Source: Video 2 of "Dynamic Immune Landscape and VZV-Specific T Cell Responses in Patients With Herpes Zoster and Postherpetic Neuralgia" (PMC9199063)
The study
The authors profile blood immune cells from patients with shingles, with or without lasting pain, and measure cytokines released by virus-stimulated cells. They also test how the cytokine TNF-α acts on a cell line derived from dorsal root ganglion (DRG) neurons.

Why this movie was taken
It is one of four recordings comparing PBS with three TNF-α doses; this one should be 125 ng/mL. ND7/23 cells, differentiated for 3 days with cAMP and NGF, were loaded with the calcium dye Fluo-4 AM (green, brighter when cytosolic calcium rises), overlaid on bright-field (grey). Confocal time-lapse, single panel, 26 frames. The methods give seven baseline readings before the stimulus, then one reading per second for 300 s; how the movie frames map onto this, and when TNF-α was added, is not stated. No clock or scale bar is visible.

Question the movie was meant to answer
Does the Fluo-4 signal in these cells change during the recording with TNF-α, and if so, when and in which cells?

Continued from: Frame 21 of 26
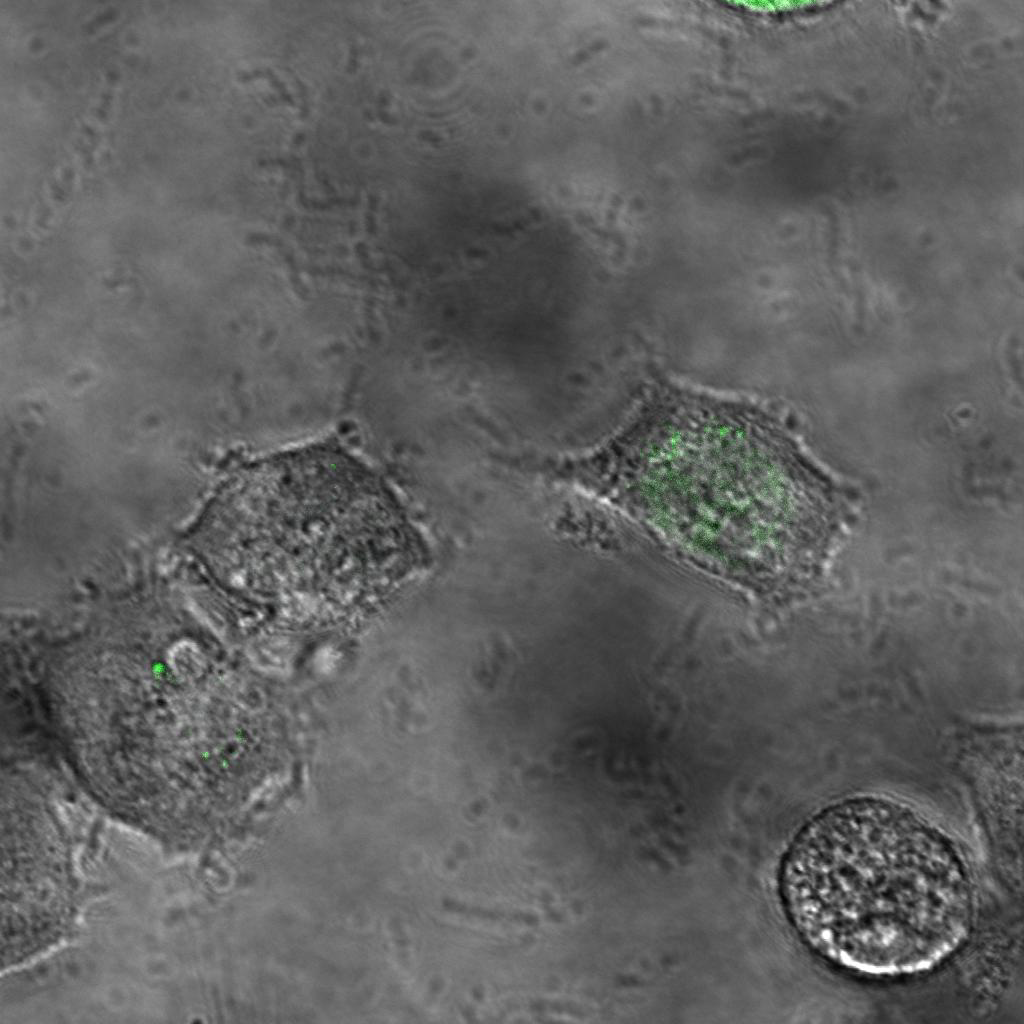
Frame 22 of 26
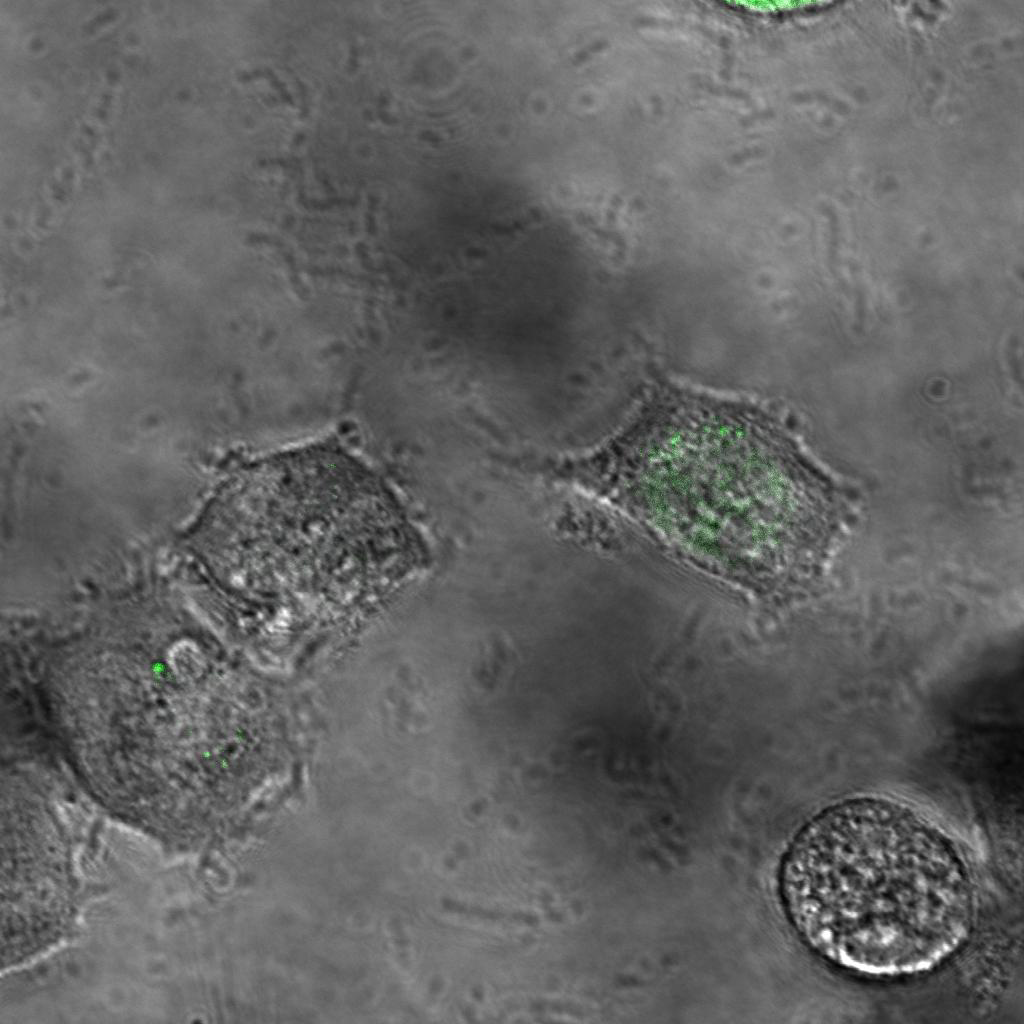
The responding cell keeps its calcium raised without a clear step up or down: its Fluo-4 haze fills the same oval at about the same strength, with the puncta still along one edge. It has now varied without growth since about frame 17, which makes a plateau more plausible, with entry or leak nearly matched by pumps and exchangers. The lack of any clear fall suggests that whatever raised the signal is still acting, or that the extra signal comes from dye that has accumulated and stayed.

The vacuolated cell still shows only puncta. Its touching neighbour, the middle cell, shows faint specks at the upper edge of its earlier range, too little to call a rise. The loose body that had reached their margin has slid to the junction between the two cells, where it makes a bright distortion; both outlines stay intact. A large shadow now falls beside the rounded cell, probably from material floating above the focal plane; that cell stays intact and without signal.

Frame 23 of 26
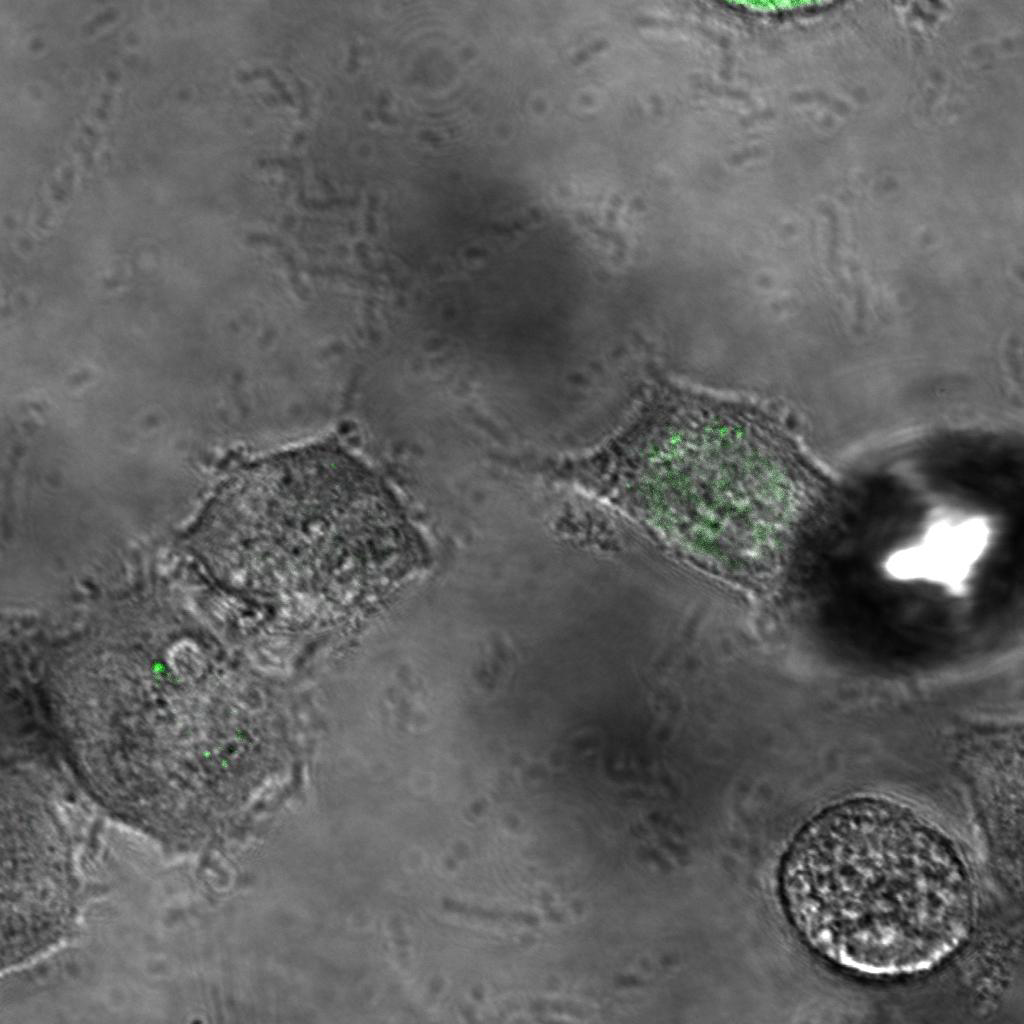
The responding cell keeps its calcium raised, with no clear spike or fall. Its Fluo-4 haze fills the same oval at similar strength, and its puncta have not moved. Another step without growth adds modestly to the case for a plateau, in which clearance roughly matches entry or leak.

The middle cell may be starting its own rise. Its Fluo-4 signal, spread as faint specks across the cell body, is now about twice its level in frames 20 and 21. The loose body had touched its margin just before, so gentle contact is a possible trigger, as is a late response to TNF-α; it is still too weak to be sure of. The vacuolated cell it touches shows only puncta, and the junction is clear again.

A large body now hides the responding cell's far margin. It is probably the same floating material that shadowed the rounded cell in frame 22, and could be a bubble, clump or detached cell. It looks out of focus, so it probably passes above the cell without touching it; the hidden margin is obscured, not retracted. Its departure uncovers part of another spread cell beside the rounded one, also without visible Fluo-4 signal.

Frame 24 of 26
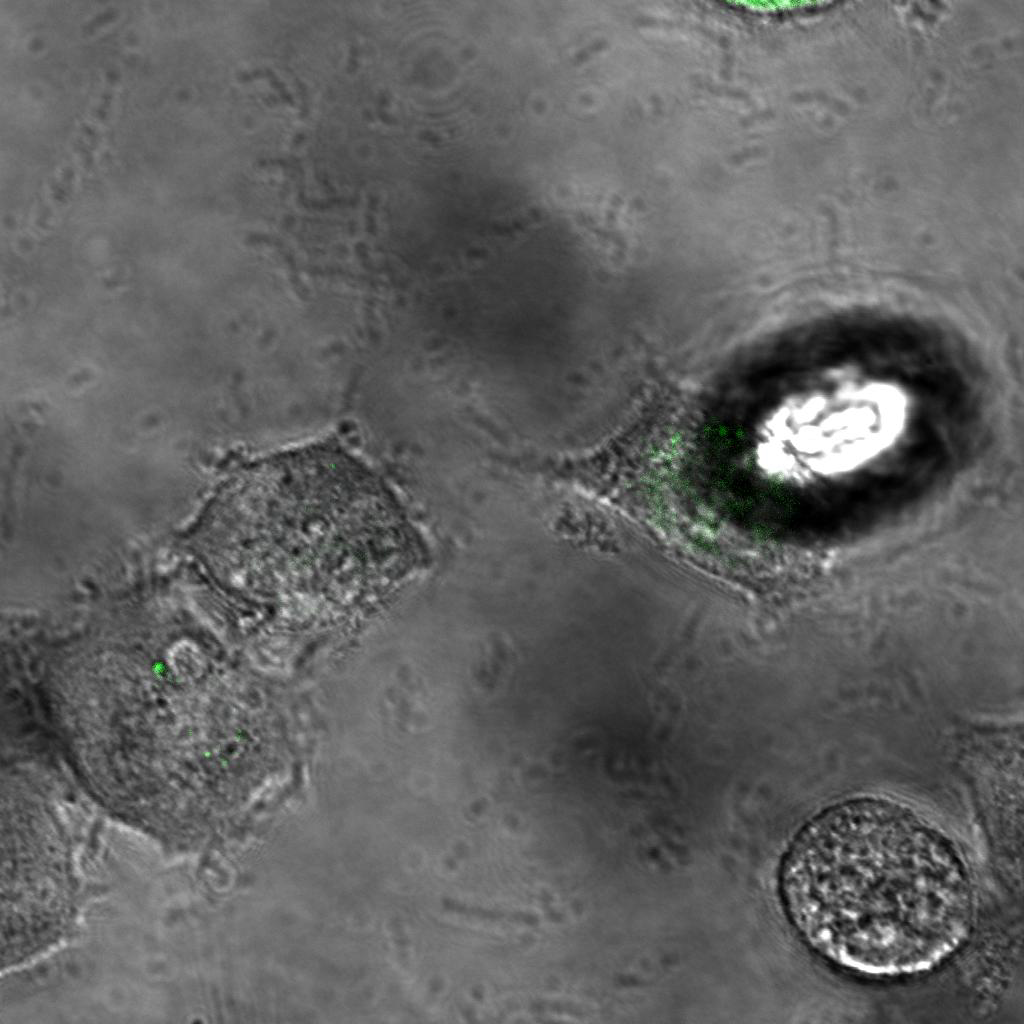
The responding cell still holds raised calcium while the floating body passes over it. Its Fluo-4 haze and upper puncta show through the body's dark rim in their usual places, where almost no bright-field light reaches the overlay. The haze is therefore real fluorescence from the cell, probably because the dye is excited and collected from below, while the body blocks only the lamp light from above. Against that dark rim the haze looks finer and more even, so bright-field grain probably explains part of its earlier patchiness. Its dimness there cannot be read as falling calcium, but the side of the oval left uncovered is also slightly dimmer than in frame 23.

The cell's lower far margin is uncovered and looks intact, which supports obscuring rather than retraction. Nothing in the visible cell shifts, so the body is probably not dragging on it.

The middle cell's signal climbs again, to about three times its frame 20 level, and across both sides of the cell body rather than at isolated specks. A repeated increase in the same cell makes a second, much weaker rise likely. The vacuolated cell it touches shows only puncta, so nothing spreads between them.

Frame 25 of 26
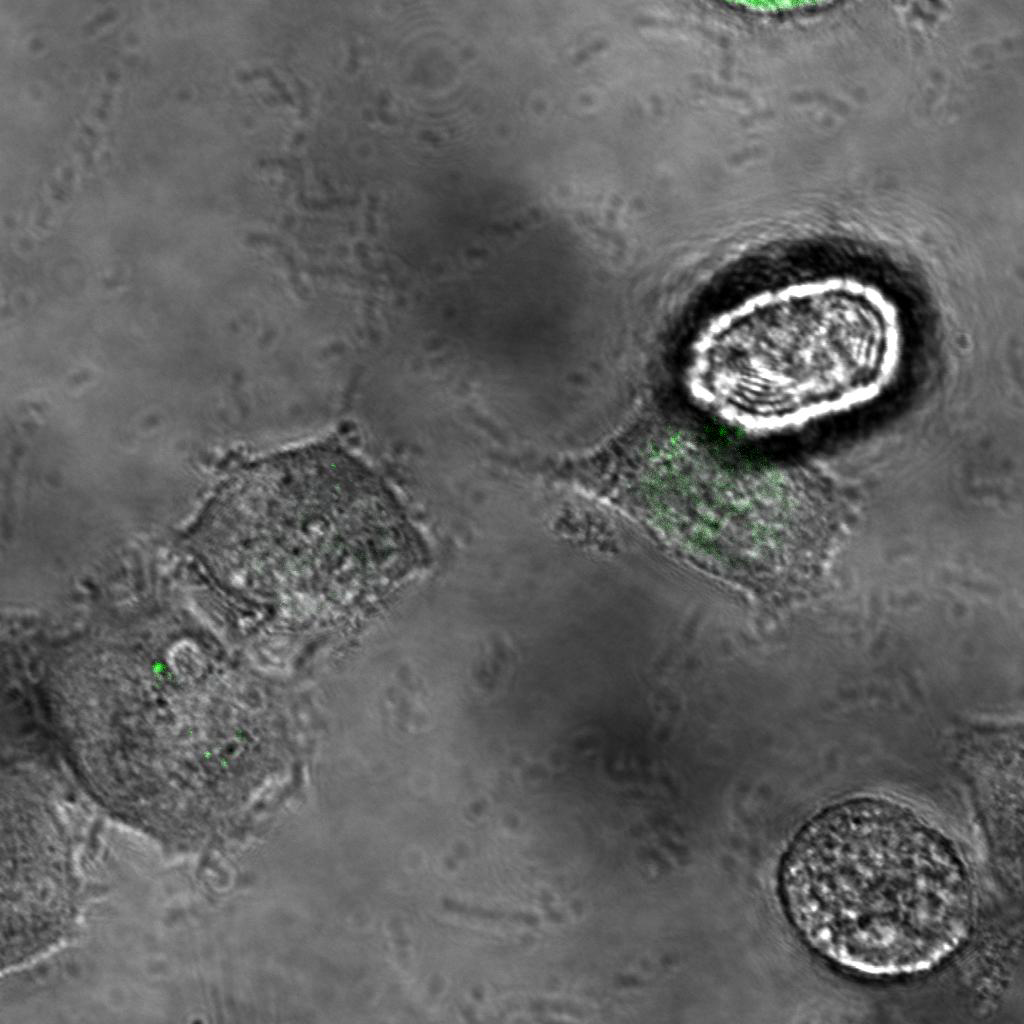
The responding cell has kept most of its raised calcium through the floating body's passage. As the body moves off most of the cell, it uncovers the same oval of Fluo-4 haze, but about a fifth dimmer than in frames 19 to 21, including where it was never covered. The edge cell and the vacuolated cell's puncta dim over the same frames, so bleaching may explain this, although calcium beginning to fall would look the same. The puncta near the upper edge still show through the body's dark rim, and the uncovered far margin is intact, so the cell neither retracted nor brightened in response to the passage.

The body is now sharper, so it has probably moved closer to the focal plane. It shows no Fluo-4 signal, which argues against a well-loaded cell with high calcium but not against a dead or unloaded one.

The middle cell brightens for a further frame, to about four times its frame 20 level, while the other cells dim. That contrast argues against a shared imaging change and supports a slow, late calcium rise or continued dye activation in this cell alone. The vacuolated cell still shows only puncta.

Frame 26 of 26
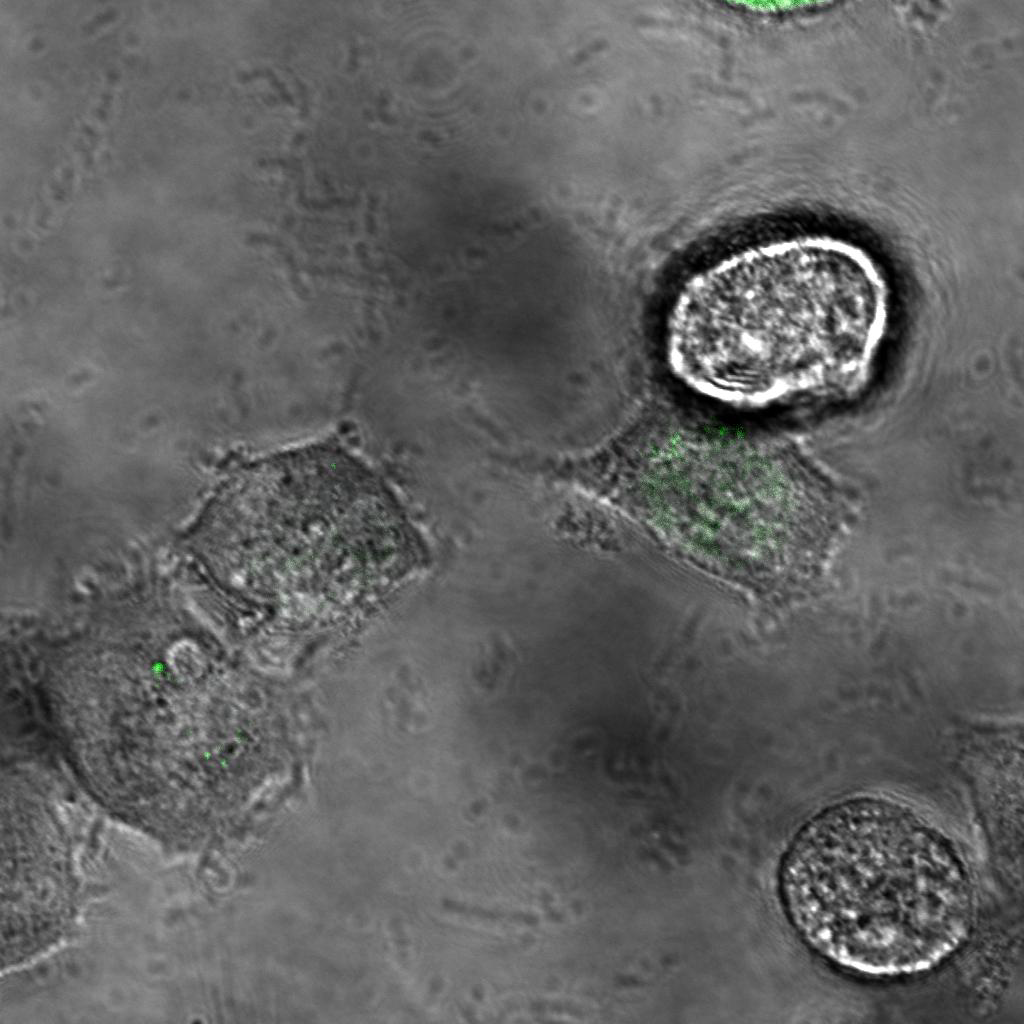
The responding cell ends the movie with its calcium still raised: its Fluo-4 haze fills the same oval, about a quarter below its frame 19–21 maximum but far above its starting level, with no late spike. The floating body has moved almost clear of it, uncovering more of the upper margin, which is intact. The body now shows a granular interior and a notched outline, so it is probably a detached cell tumbling in the medium; a bubble is unlikely. It carries no visible Fluo-4 signal.

The middle cell brightens again, so it has risen in every frame from 22 to 26 and is still climbing at the end. Its haze now spreads across much of the cell body, at roughly a seventh of the first cell's strength. The vacuolated and rounded cells show no rise.

Overall, one cell gives a clear, slow rise that begins at the frame 7–8 disturbance, reaches its maximum around frames 17 to 21 and then dims slightly; a second starts about fifteen frames later. The timing fits TNF-α, but the PBS recording also contains slow rises after a similar jolt, so mechanical stress or dye accumulation could explain both.

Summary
Neurons keep cytosolic calcium low by pumping it out of the cell and into stores, so a slow, lasting rise means that entry or leak has outpaced clearance. TNF-α could shift this balance: in mouse DRG neurons a brief pulse raises calcium in a subset of cells, through TNFR1, TRPV1 and TRPA1 and entry from outside rather than stores (PMC9543404). No clock is visible, so times are frame numbers.

In frames 1–7, the spread ND7/23 cells stay calcium-quiet, with Fluo-4 mostly in puncta that are probably dye-filled vesicles. A mechanical disturbance spans frames 7–8, probably the addition of TNF-α, since the companion recordings show the same streaking at that point. From frame 8, one cell gains a haze that grows to a maximum at about frames 17–21, without a spike or wave, then dims by about a quarter by frame 26. The middle cell starts a second, much weaker rise at frames 22–23 and is still climbing at the end. The vacuolated and rounded cells show no rise. The edge cell stays bright but dims late, as do the puncta, so bleaching may contribute to the dimming. A probable detached cell drifts past in frames 23–26; the cell beneath it does not brighten.

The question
Partly answered. The Fluo-4 signal does change, in two cells. In the isolated spread cell with a process, signal outside the puncta doubles at frame 8, doubles again by frame 12, is about nine times its early level at frames 17–21, and remains high in frame 26. Weak signal is displayed as black, so such ratios are only approximate. The middle cell rises in every frame from 22 to 26, to about a seventh of the first cell's strength. The other spread cells stay punctate or dark. Very little of the edge cell is saturated; it shows no rise.

The movie does not show that TNF-α caused either rise. In the PBS recording two of three cells also brighten slowly after a similar disturbance, though they start about ten frames later and climb over the whole recording. The higher-dose recordings give stronger responses that return toward baseline: at 250 ng/mL a slow climb peaking near frame 43, and at 500 ng/mL a sharp rise in several cells after a second disturbance near frame 25. This recording ends at frame 26, so a later peak or recovery would be missed. With so few cells per condition, and no interval or matched display scale stated in the movies, these comparisons are only suggestive.

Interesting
First, the haze fills an oval in the cell body and spares the process and margins. It could mark nuclear calcium, which can influence transcription, or simply the thickest region. Confidence in the oval is high, but in a nuclear origin low. A nuclear stain with a ratiometric or nucleus-targeted indicator would test it.

Second, the middle cell's rise begins about fifteen frames after the first cell's, just after a loose body touched its margin, and grows while the other cells dim. Responses may be staggered because cells differ in TNFR1 or channel levels, contact may have opened mechanosensitive channels, or dye may be accumulating slowly. Confidence in the rise is moderate to high, in its cause low. Longer recordings in calcium-free medium and with a TNFR1 blocker, each beside PBS, could separate these.

Third, the punctum beside the vacuole stays in place but loses more than half its signal over the movie, at a steady pace, apart from its brief loss of focus in frame 7. It probably marks dye in a lysosome that is bleaching, which means slow rises elsewhere are if anything underestimated. Confidence in vesicular dye is moderate. LysoTracker co-staining, and probenecid to reduce dye sequestration, would test it.

